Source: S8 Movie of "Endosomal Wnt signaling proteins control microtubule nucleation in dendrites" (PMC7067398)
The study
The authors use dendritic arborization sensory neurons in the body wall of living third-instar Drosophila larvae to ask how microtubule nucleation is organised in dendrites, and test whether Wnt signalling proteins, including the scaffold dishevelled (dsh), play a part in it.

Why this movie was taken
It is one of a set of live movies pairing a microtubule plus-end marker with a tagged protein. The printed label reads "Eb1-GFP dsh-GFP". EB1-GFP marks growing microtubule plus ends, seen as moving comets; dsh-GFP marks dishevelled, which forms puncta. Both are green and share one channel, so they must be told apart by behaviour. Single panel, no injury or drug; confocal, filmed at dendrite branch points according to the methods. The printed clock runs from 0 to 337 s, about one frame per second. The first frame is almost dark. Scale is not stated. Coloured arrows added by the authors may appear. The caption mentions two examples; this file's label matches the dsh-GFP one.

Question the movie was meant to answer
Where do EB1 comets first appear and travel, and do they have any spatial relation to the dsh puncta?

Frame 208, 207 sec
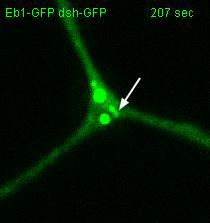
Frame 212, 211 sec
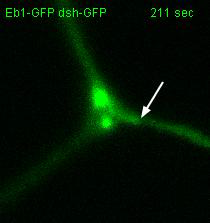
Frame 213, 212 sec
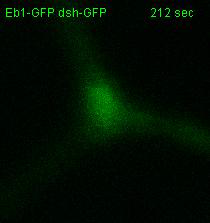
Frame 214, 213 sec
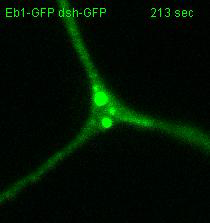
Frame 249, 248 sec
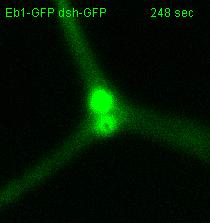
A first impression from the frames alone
Two plus ends start at or beside the same small dishevelled punctum within about 25 s and take the same branch. Seen: the middle punctum is compact at 206 s, gains an extension at 207 s, and a spot separates and runs out to about 217 s while the punctum stays. At 231 s the gap beyond the punctum is empty; at 232 s a spot stands in it and runs the same way until about 243 s. No comet is seen arriving before either run. Known: γ-tubulin is enriched at branch points in these cells. Inference: the punctum may mark a site that nucleates repeatedly, or holds one microtubule end that shrinks back and is rescued there. Rescue would give dishevelled a different role from nucleation. The second spot is already clear of the punctum when first seen, so contact is shown only for the first.

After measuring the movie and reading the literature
Second microtubule start not tied to dishevelled spot
At one fly nerve-cell branch point, one microtubule tip grows out of a small dishevelled spot, but the second, 25 frames later, first appears beside the spot with an unlit gap between them, so repeated starts from one spot are not shown.

What cannot be decided comes first. Only growing ends are labelled, so nucleation and regrowth look alike; there is no depth series and no comparison with sites lacking dishevelled. And the claim's key step, two starts at one spot, is seen in only one of two runs.

Dendrite branch points in these fly neurons gather microtubule nucleators, and the paper argues that endosomes carrying Wnt proteins such as dishevelled are where new microtubules begin. The first reader proposed that one small dishevelled spot starts two plus ends within 25 s.

The first start looks genuine. The spot is compact at frame 207; a frame later a streak is joined to it, whose tip then enters the right branch while the spot stays. The authors' arrow does not cause the signal. This is their own published example, in S9A Fig.

The second run is also real, but it is first seen 14 px from the spot's centre. With blur corrected, the ground between stays at noise level throughout, where the first run gave six to eight times noise. Traced back, the tip should have crossed that ground in the two preceding frames.

Using the same exit says little. A comet the first reader missed comes in from the left, merges with the lower spot and leaves by the same path. No such arrival precedes the second run. Before the first the record is less clean: a left-hand comet nears the junction at frames 158-178 and some blurred frames are raised. Behind the saturated largest spot nothing can be tested. The spacing is unremarkable: two random starts fall this close 14% of the time.

Of four other movies, none shows two starts visibly from one punctum. Two show further runs along one branch, the later ones first seen away from the spot credited with the first. S11 Fig marks two starts at one branch point, without showing where dishevelled lies.

The nearest result I opened is in the same neuron class: comets emerge one after another, in similar directions, from single Golgi stacks in the cell body, with the same regrowth caveat. What is left as new is one unmarked run beside a dishevelled spot, without contact.

Verdict: observation partly confirmed, interpretation undecided. Two nearby starts sharing an exit is likeliest (about 55%); repeated nucleation at the spot about 15%. Distances in micrometres are unsafe, since the paper's scale bars disagree about 2.5-fold. Two colours, a shaft label and depth sections would settle it.

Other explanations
(1) Repeated nucleation at the one punctum, about 15%. For: nearness, same direction; 15 of 15 pooled comets on Rab5 puncta were on dsh-positive ones. Against: no contact in run B; 0 of 4 other movies show it.
(2) Regrowth of run A's microtubule after shrinking back, about 14%. For: same track, start a little way along it. Against: nothing direct; EB1 does not mark a shrinking or paused shaft, so untestable here. Regrowth 14 px away would not place rescue on dsh.
(3) A comet already growing that came into focus or out from behind a bright punctum, about 15%. For: the frame 24-58 comet does this. Against: left arrival excluded before B; depth and the saturated punctum are not.
(4) Artefact, about 1%: steady travel over 9 or more registered frames argues against.
For run A alone: start at the punctum about 75%; the left readings at frames 178-193, in blurred frames, and emergence from behind it are the main doubts.

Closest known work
Nearest: PMC7394546 (opened in passages). EB1-GFP in class I da neurons; comets emerge sequentially from the same somatic Golgi stack in similar directions, read as suggestive of consecutive nucleation, with regrowth named as the alternative and tested by cooling and warming. Same: serial same-direction starts at one organelle. Differs: soma Golgi, not a dsh punctum at a dendrite branch point.
PMC7067398 (source, opened): starts at dsh puncta, including run A; no repeats per punctum described.
PMC11703082 (opened in passages): new comets concentrate at branch points; no repeats per punctum in the passages read.
PMC11128279 (abstract opening only): most Golgi outposts lack gamma-TuRC.
Left as new: only the unmarked second run beside a dsh punctum, n = 1, without contact.

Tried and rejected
Link between punctum and run B: absent after blur correction. Arrow overlay as the cause of run A's signal: rejected. Arrival from the left: excluded before B; before A not clean in blurred frames. Arrival from above: none in the open part before B; hidden part untestable. Unusual timing: rejected (14% for two starts, 38% for three). Same-punctum repeats in S12-S14: none. Growth speed in PMC3570434: no match, so clock and scale are unchecked. Original Golgi-outpost nucleation papers: not returned by search, not read. Corrected from my first draft: the frame-231 reading (73, not 62), the baseline ranges before runs A and B, and the chance figure, which had counted the through-going comet as a start.

